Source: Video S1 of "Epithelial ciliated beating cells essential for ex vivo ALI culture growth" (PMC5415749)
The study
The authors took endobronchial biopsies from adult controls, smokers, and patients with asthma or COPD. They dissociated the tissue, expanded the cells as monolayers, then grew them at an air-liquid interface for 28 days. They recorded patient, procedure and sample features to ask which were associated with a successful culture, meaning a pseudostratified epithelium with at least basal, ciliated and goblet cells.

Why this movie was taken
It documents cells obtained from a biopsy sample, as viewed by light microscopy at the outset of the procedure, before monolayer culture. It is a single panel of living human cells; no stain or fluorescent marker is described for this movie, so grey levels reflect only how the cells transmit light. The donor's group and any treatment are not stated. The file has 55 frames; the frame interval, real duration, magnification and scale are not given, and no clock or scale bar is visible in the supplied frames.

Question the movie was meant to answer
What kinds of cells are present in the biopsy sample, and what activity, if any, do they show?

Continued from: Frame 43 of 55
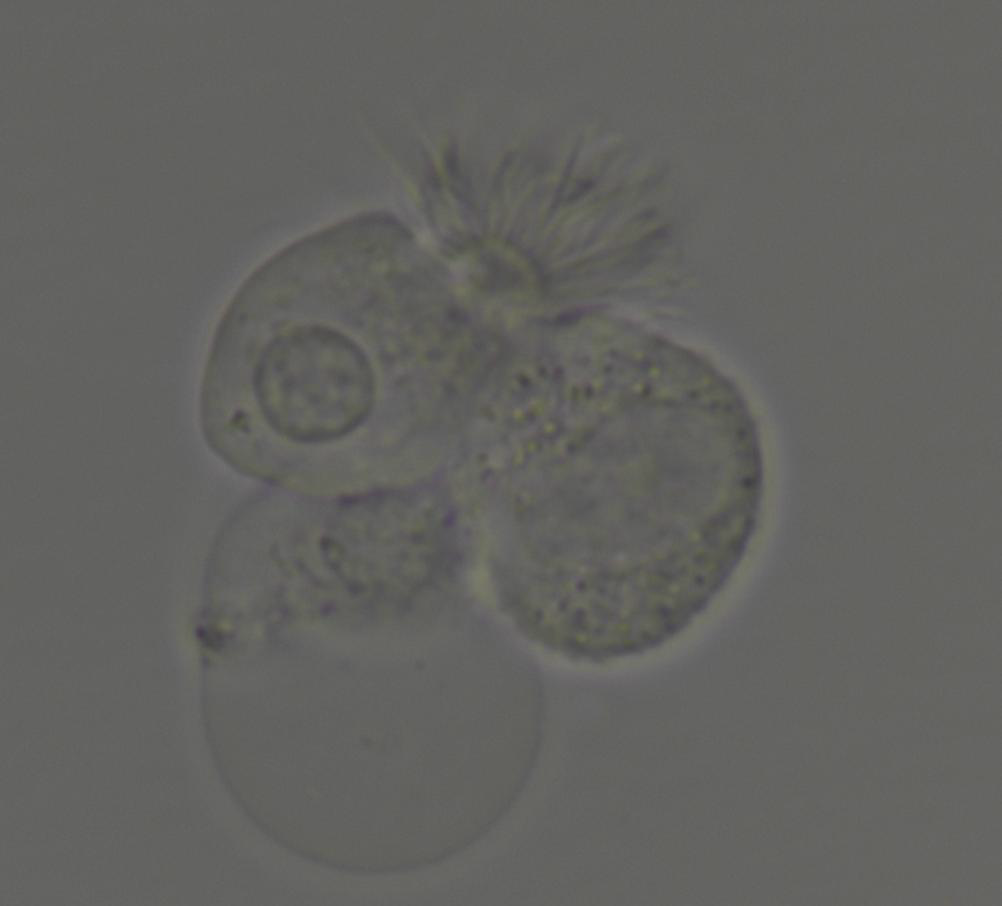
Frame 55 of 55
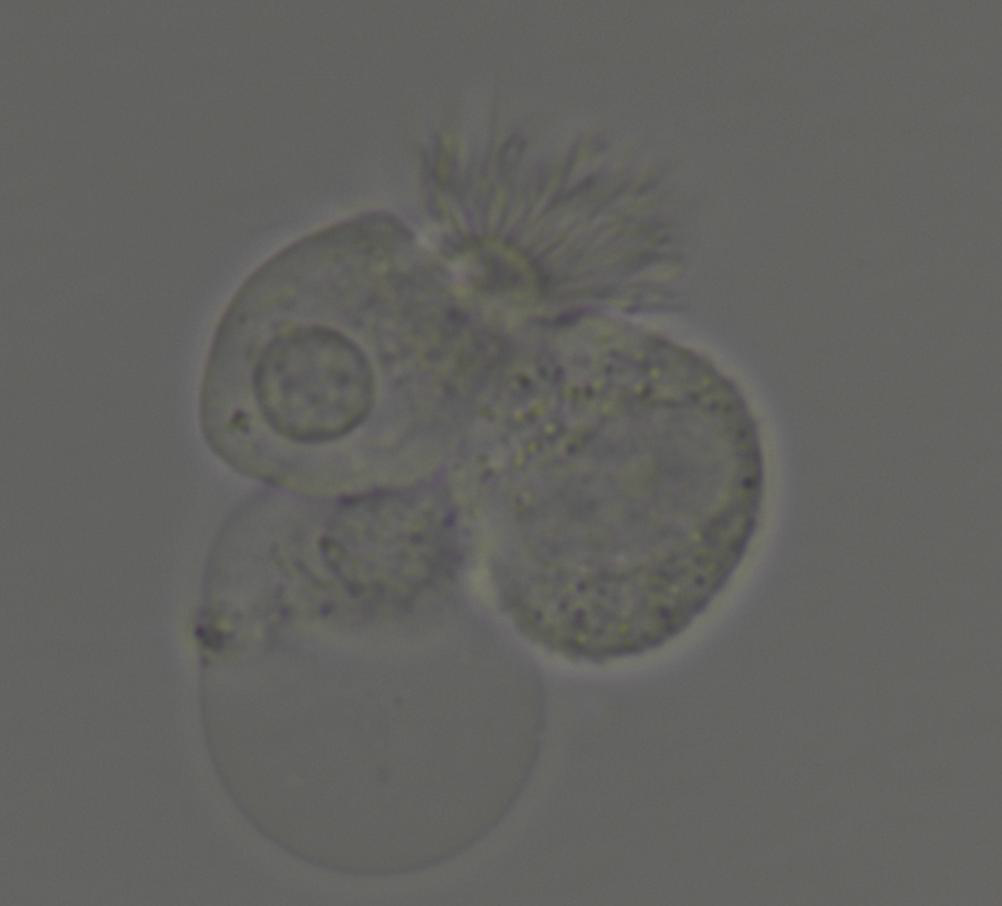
The ciliated cell is still beating at the end of the movie, with no clear loss of reach, so ATP supply and dynein-driven bending have lasted throughout. Its central tips gather into a dense band on alternate frames, then open into the current fan. The cilia over the granular cell return most nearly every third frame, and the outer cilia sweep low over the pale cell and recover at no fixed spacing. One shared beat rate, however sparsely sampled, would give every group the same apparent period. Two overlaps of the central tips per cycle would not turn a near-three-frame rhythm into a two-frame one either. So the groups probably beat at different rates, although overlap in projection and the short record limit confidence.

The balloon is still enlarging slowly, and the pale cell's free edge has crept farther out, yet both outlines stay closed and the balloon's particles stay inside, so swelling has not ended in lysis.

The biopsy therefore yielded at least one functioning ciliated cell beside apparently damaged neighbours. Goblet and basal cells cannot be identified here. In airway epithelium generally, basal cells are the progenitors (PMC3087716) and ciliated cells are terminally differentiated, so this beating shows survival, not that a culture will succeed.

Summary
A ciliated cell freed from the bronchial biopsy beats throughout the movie, frames 1 to 55; real times are unknown. In motile cilia generally, dynein uses ATP to slide axonemal doublets, and the anchored shafts turn that sliding into bends. Here the tuft changes posture by frame 2 and reverses by frame 4, while its bases stay on the apical dome. Central tips repeatedly bunch and open, outer cilia lean over the pale cell and recover, and cilia on the granular side curl toward that cell and straighten, with no lasting stop. Postures on the granular side return about every 2.8 frames, and the central tips alternate every two frames late on. These are apparent periods that may be aliased, and without a frame rate they give no beat frequency.

The neighbours show no beating, and the compact cell keeps its granules. Particles wander in the lower cell's balloon, probably by Brownian motion in watery fluid. The balloon enlarges steadily, by about 3% in diameter between the first and last five frames, which would be roughly 9% in volume if it is a sphere. The pale cell's free edge also creeps outward.

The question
The movie answers this partly. It clearly shows at least one ciliated cell with active cilia: the tuft is recognisable in frame 1, its movement appears in frame 2, its reversal in frame 4, and beating persists at frames 17, 37 and 55. The paper's companion movie shows another beating ciliated cell, also bearing a bleb, that rocks with its own beat. It does not establish the identity of the other cells. The compact granular cell, the pale cell with its distinct nucleus and the ballooned cell cannot be called goblet or basal without markers, and their viability is untested. Two clips cannot represent the biopsies, and beating by a terminally differentiated cell does not predict culture success.

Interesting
The balloon's swelling is gradual from start to finish. The pale cell's nucleus and free edge also move away from the dome while the dome and granular cell stay almost still, and the nucleus keeps its size, so drift or a magnification change is unlikely. Water entry through failing volume control would explain it; flattening could too. I am confident of the enlargement and unsure of its cause. Z-stacks with a membrane-impermeant dye and changed osmolarity would test it.

Central and granular-side cilia repeat at different apparent periods. Aliasing hides the true rates but cannot split one shared rate into two, so the groups probably beat at different rates on this splayed dome. Overlap in projection and a short record keep confidence moderate; high-speed imaging with tracking of individual cilia would decide.

Cilia keep beating beside, or perhaps on, a swelling cell. Pale-cell cytoplasm runs up beneath the dome without a clear boundary, while a dark cleft separates the dome from the granular cell, so the pale cell is the likelier owner, though overlap leaves this a guess. Airway ciliated cells cluster mitochondria just beneath the apical membrane (PMC10927548), so a local ATP supply might sustain beating while the rest of the cell swells. Confocal imaging with membrane and acetylated-tubulin labels would settle ownership, and viability dyes and ATP sensors would test the cell's state.

